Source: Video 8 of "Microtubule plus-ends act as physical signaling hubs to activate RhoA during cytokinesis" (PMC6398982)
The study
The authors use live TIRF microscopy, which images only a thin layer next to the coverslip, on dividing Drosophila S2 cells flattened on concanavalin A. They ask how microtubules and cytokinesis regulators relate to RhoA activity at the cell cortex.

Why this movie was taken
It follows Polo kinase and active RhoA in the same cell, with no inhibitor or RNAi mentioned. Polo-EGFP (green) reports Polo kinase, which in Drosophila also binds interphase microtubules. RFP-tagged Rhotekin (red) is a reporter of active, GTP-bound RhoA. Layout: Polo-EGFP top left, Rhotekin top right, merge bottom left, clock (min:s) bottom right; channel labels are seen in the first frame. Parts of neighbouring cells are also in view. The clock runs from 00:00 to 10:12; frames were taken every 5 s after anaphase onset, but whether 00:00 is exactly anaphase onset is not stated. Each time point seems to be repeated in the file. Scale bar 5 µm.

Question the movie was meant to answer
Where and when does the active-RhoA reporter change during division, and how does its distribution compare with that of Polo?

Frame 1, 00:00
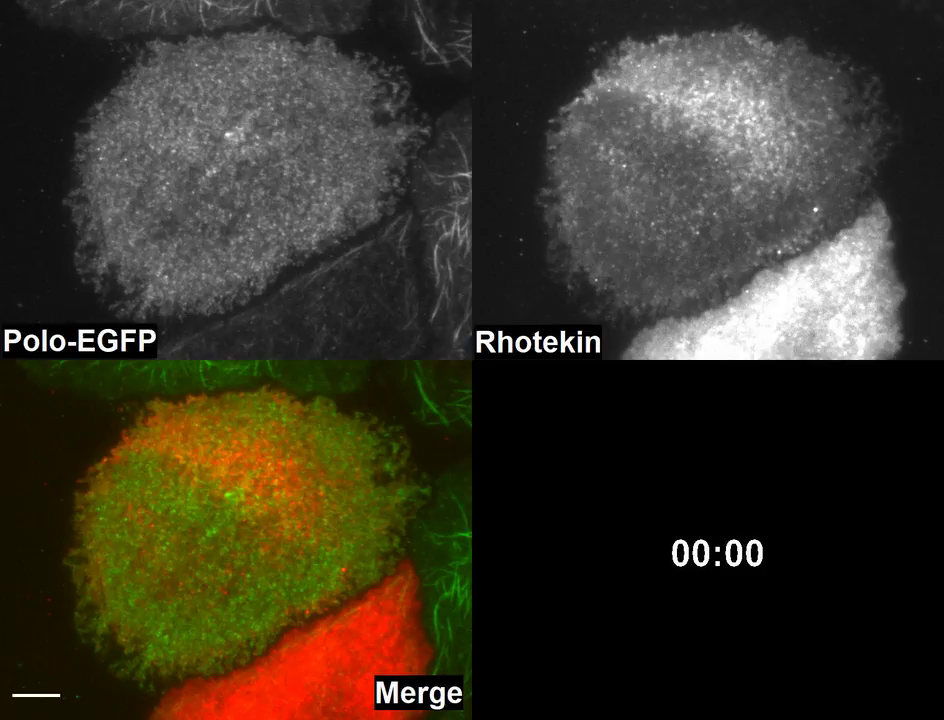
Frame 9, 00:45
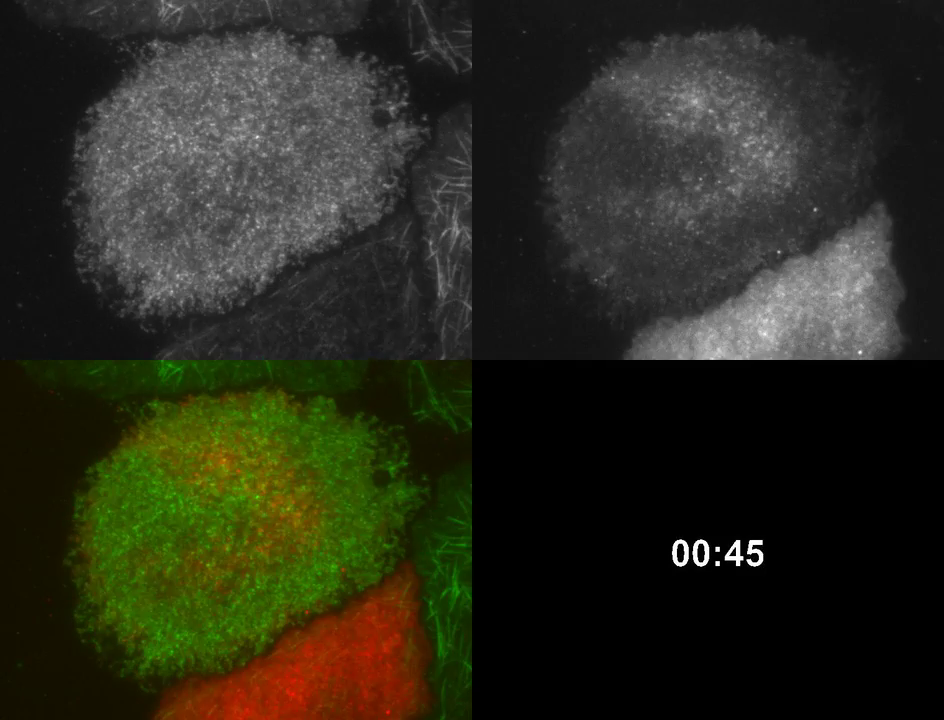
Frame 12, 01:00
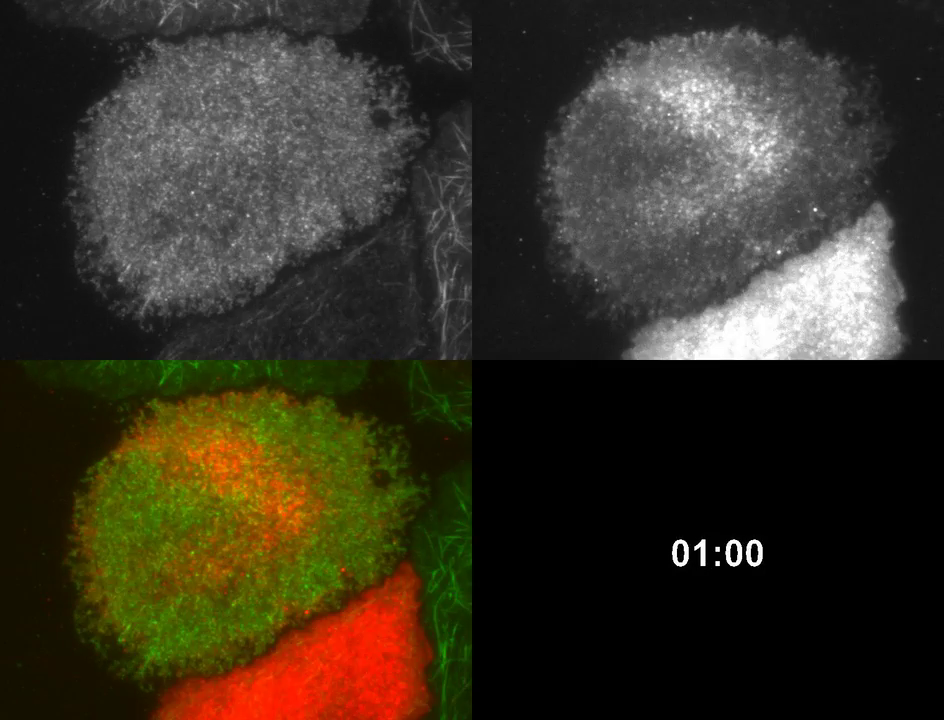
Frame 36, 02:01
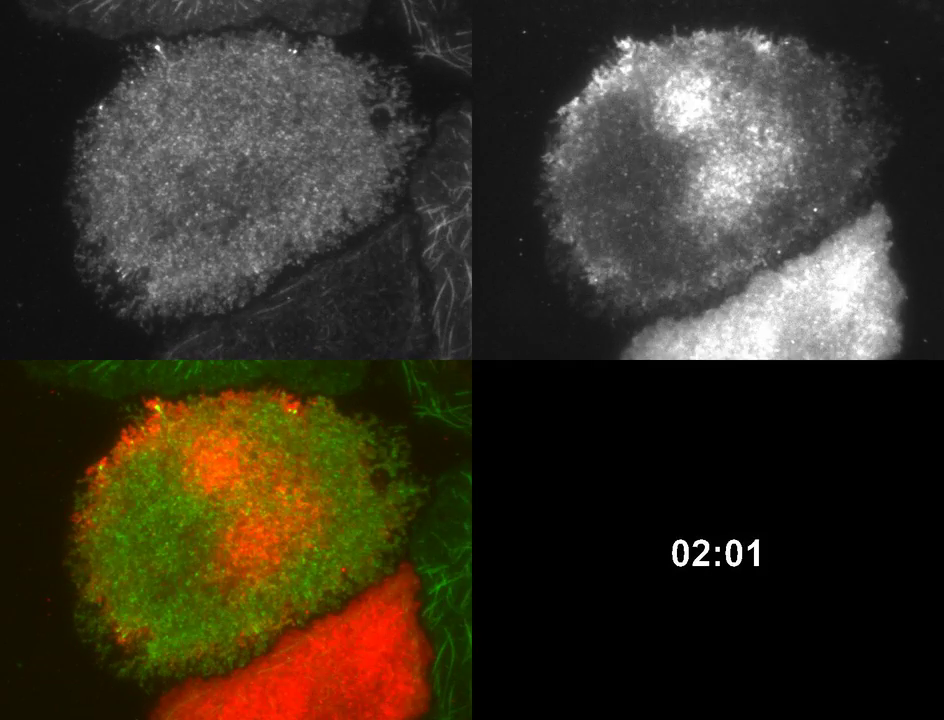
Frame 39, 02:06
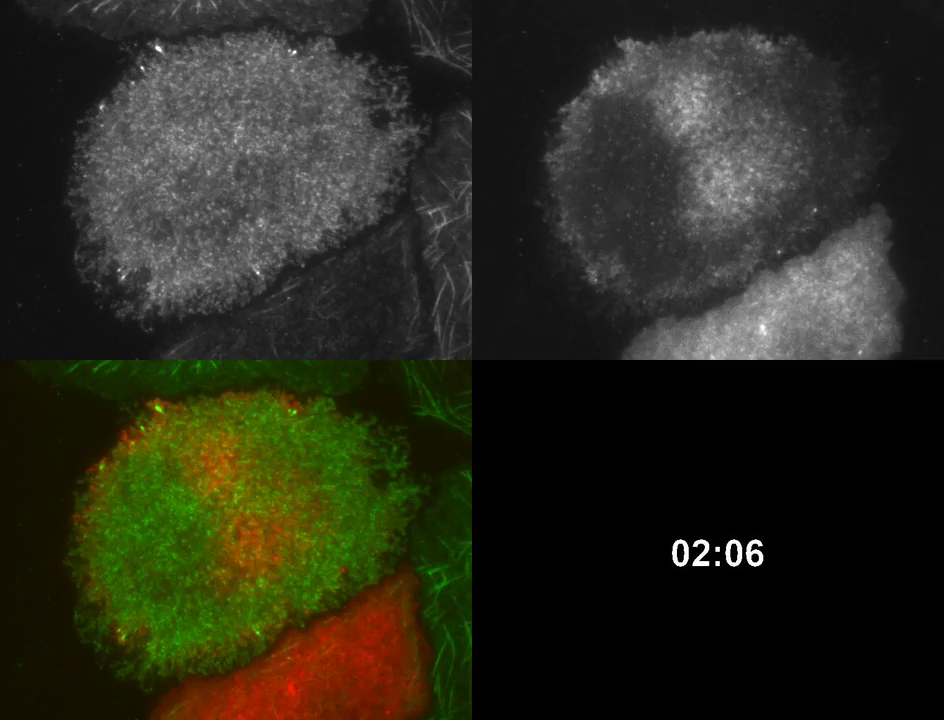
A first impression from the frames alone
RhoA is already active in a one-sided zone that bends into an arc before probable anaphase onset and before any Polo tips reach the margin. Frames: Rhotekin is enriched in a broad zone near the upper margin at 00:00. By 00:45-01:31 it has left that margin and curves around a reporter-poor area, while basal Polo stays evenly punctate. Established: equatorial RhoA activation by Ect2/Pebble is normally restrained until anaphase, when Cdk1 activity falls. Inference: if the switch from 15 s to 5 s sampling after 01:15 marks anaphase onset, this cortex has a patterned, moving Rho zone beforehand, which the eventual belt may inherit. Polo-independent GEF input, spindle position or cortical flow could steer it. Uneven coverslip contact and uncertain staging are the main alternatives.

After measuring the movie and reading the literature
Lopsided active-Rho patch comes before division belt
In one dividing fly cell, the active-Rho reporter is already concentrated in an off-centre patch at the start of the movie, which turns and straightens into the division belt, with no Polo-bearing microtubule tip seen at the cell edge until 75 s; whether this starts before or after anaphase begins cannot be settled from this movie, though early anaphase is more likely.

Anaphase onset is not marked in this movie, so the claim that matters most, that the pattern precedes anaphase, cannot be tested directly. The patch turning into the belt was seen in 1 of 5 Rhotekin cells examined.

In that cell the patch is real. At the start the active-RhoA reporter is about twofold enriched on the upper side of the cell's underside, while Polo-EGFP in the same thin layer is almost flat (1.07x), which argues against uneven contact with the coverslip. Maps are stable between time points, there is no drift, clipping is negligible until the belt, and three dim time points affect the whole red panel.

Over two and a half minutes the patch bends, turns by about 30 degrees and straightens, while the lower-left cortex loses reporter. It overlaps the later belt more than any of 71 rotated or mirrored copies of the first map (0.32 against at most 0.29). Whether the belt inherits its place from the patch, or both follow an unseen spindle, is untested.

Two details need correcting. The peak starts 6-8 um inside the margin, not at it. And a Polo tip reaches the upper-left margin at 01:15, within the flagged frames, with Rhotekin rising beside it. Zone before visible tips holds to 01:00.

On timing, the evidence is mixed. For onset near 01:31: slow sampling ends there, Methods describe slow imaging until onset in the inhibitor experiments, and Fig 3C seems to show Polo puncta near the margin at onset. For an earlier onset: the text's 2-3 minutes from onset to Polo tips, Video 4's time course, and Video 16, where marginal Rho also comes before the switch. I favour onset at or before about 00:40, making the arc early anaphase.

Repetition is poor. Video 16 has an early off-centre zone, but MKLP1 is raised there too and the zone dissolves without forming a belt. Video 7 lacks it, Video 18 starts too late, and Video 26, depleted of MKLP1, is flat.

The paper says tip and midzone signals arrive together or tips come first, and does not describe a zone that comes first; Fig 2E shows only the later belt. The nearest paper opened reports Rho activity spread over the starfish cortex at anaphase onset gathering at the equator. What remains new is one off-centre, tip-free start in one S2 cell: a new case of known behaviour.

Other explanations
(a) Patterned Rho activity truly before anaphase (0.17). For: slow sampling until 01:31, Methods sentence, variable tip lag (Fig 3C), and up to about 40 s before onset if tips are matched to Video 4. Against: 2-3 min rule in the text, tip at 01:15, polar clearing already under way by 01:00-01:31, and the switch lagging marginal signal in Video 16.
(b) Uneven adhesion, membrane folding or accessible volume (0.12). For: no membrane marker; Video 16's zone has MKLP1 raised 1.31x. Against: Polo in the same layer 1.02-1.07x over the flagged frames up to 01:31; the zone turns and merges into a belt without drift.
(c) Rho wave or cortical flow carrying reporter (0.11). For: displacement and bending; starfish precedent. Against: no repeated wave seen. Flow could not be tested: red speckle correlation between frames only about 0.2.
(d) Activation by Polo-positive tips: not seen as cause up to 01:00 (no tip at the margin, peak 6-8 um inside). Tips below detection or above the TIRF layer are not excluded.

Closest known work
Nearest opened: PMC4905281 (passages; Goryachev 2016): in starfish blastomeres Rho-actin waves arise over the cortex at anaphase onset, vanish from the poles and gather at the equator into a static zone. Same: broad to narrow with polar clearing. Different: waves, cell type, not lopsided. Left as new: a single off-centre zone in one flattened S2 cell, seen before Polo tips at the margin.
PMC6398982 (opened, source): same cell, equatorial and tip Rho, zone-first order not described. PMC3763371 (opened, passages; Matthews 2012): Ect2-dependent cortical RhoA activity in prometaphase human cells, repositioned to the equator at anaphase, so Rho before anaphase is not new in itself. PMC9683116 (opened, passages): anillin narrows at the equator; RhoA seen 6-8 min after onset in HeLa. PMC10238489, PMC9799973 (abstracts only): asymmetric RhoGEF in fly neuroblasts and worm embryos.

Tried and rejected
Polo as depth control: argues against most uneven contact. Rotation/reflection null: overlap with belt is not from zone size or cell shape alone. Saturation: negligible before the belt. Whole-panel dimming at 00:45, 02:06 and 02:26: rejected as biology. Speckle correlation for flow: uninformative. Edge-spot counts in Video 8 are 0-3 (background) to 01:00 and still only 2 at 01:15, so the first-tip call rests on one tip by eye and peak intensity; Video 4 counts also start at 2, and rise to 9 by 01:00. Polo midzone for spindle axis: not visible in this plane. Central Polo cluster as a staging mark: in Video 4 only 1.40x at 00:00 against 1.73x here, so a weak likeness and not used for dating. Measurements against repetition: Video 16 zone dissolves; Video 7 and Video 26 show no matching zone.

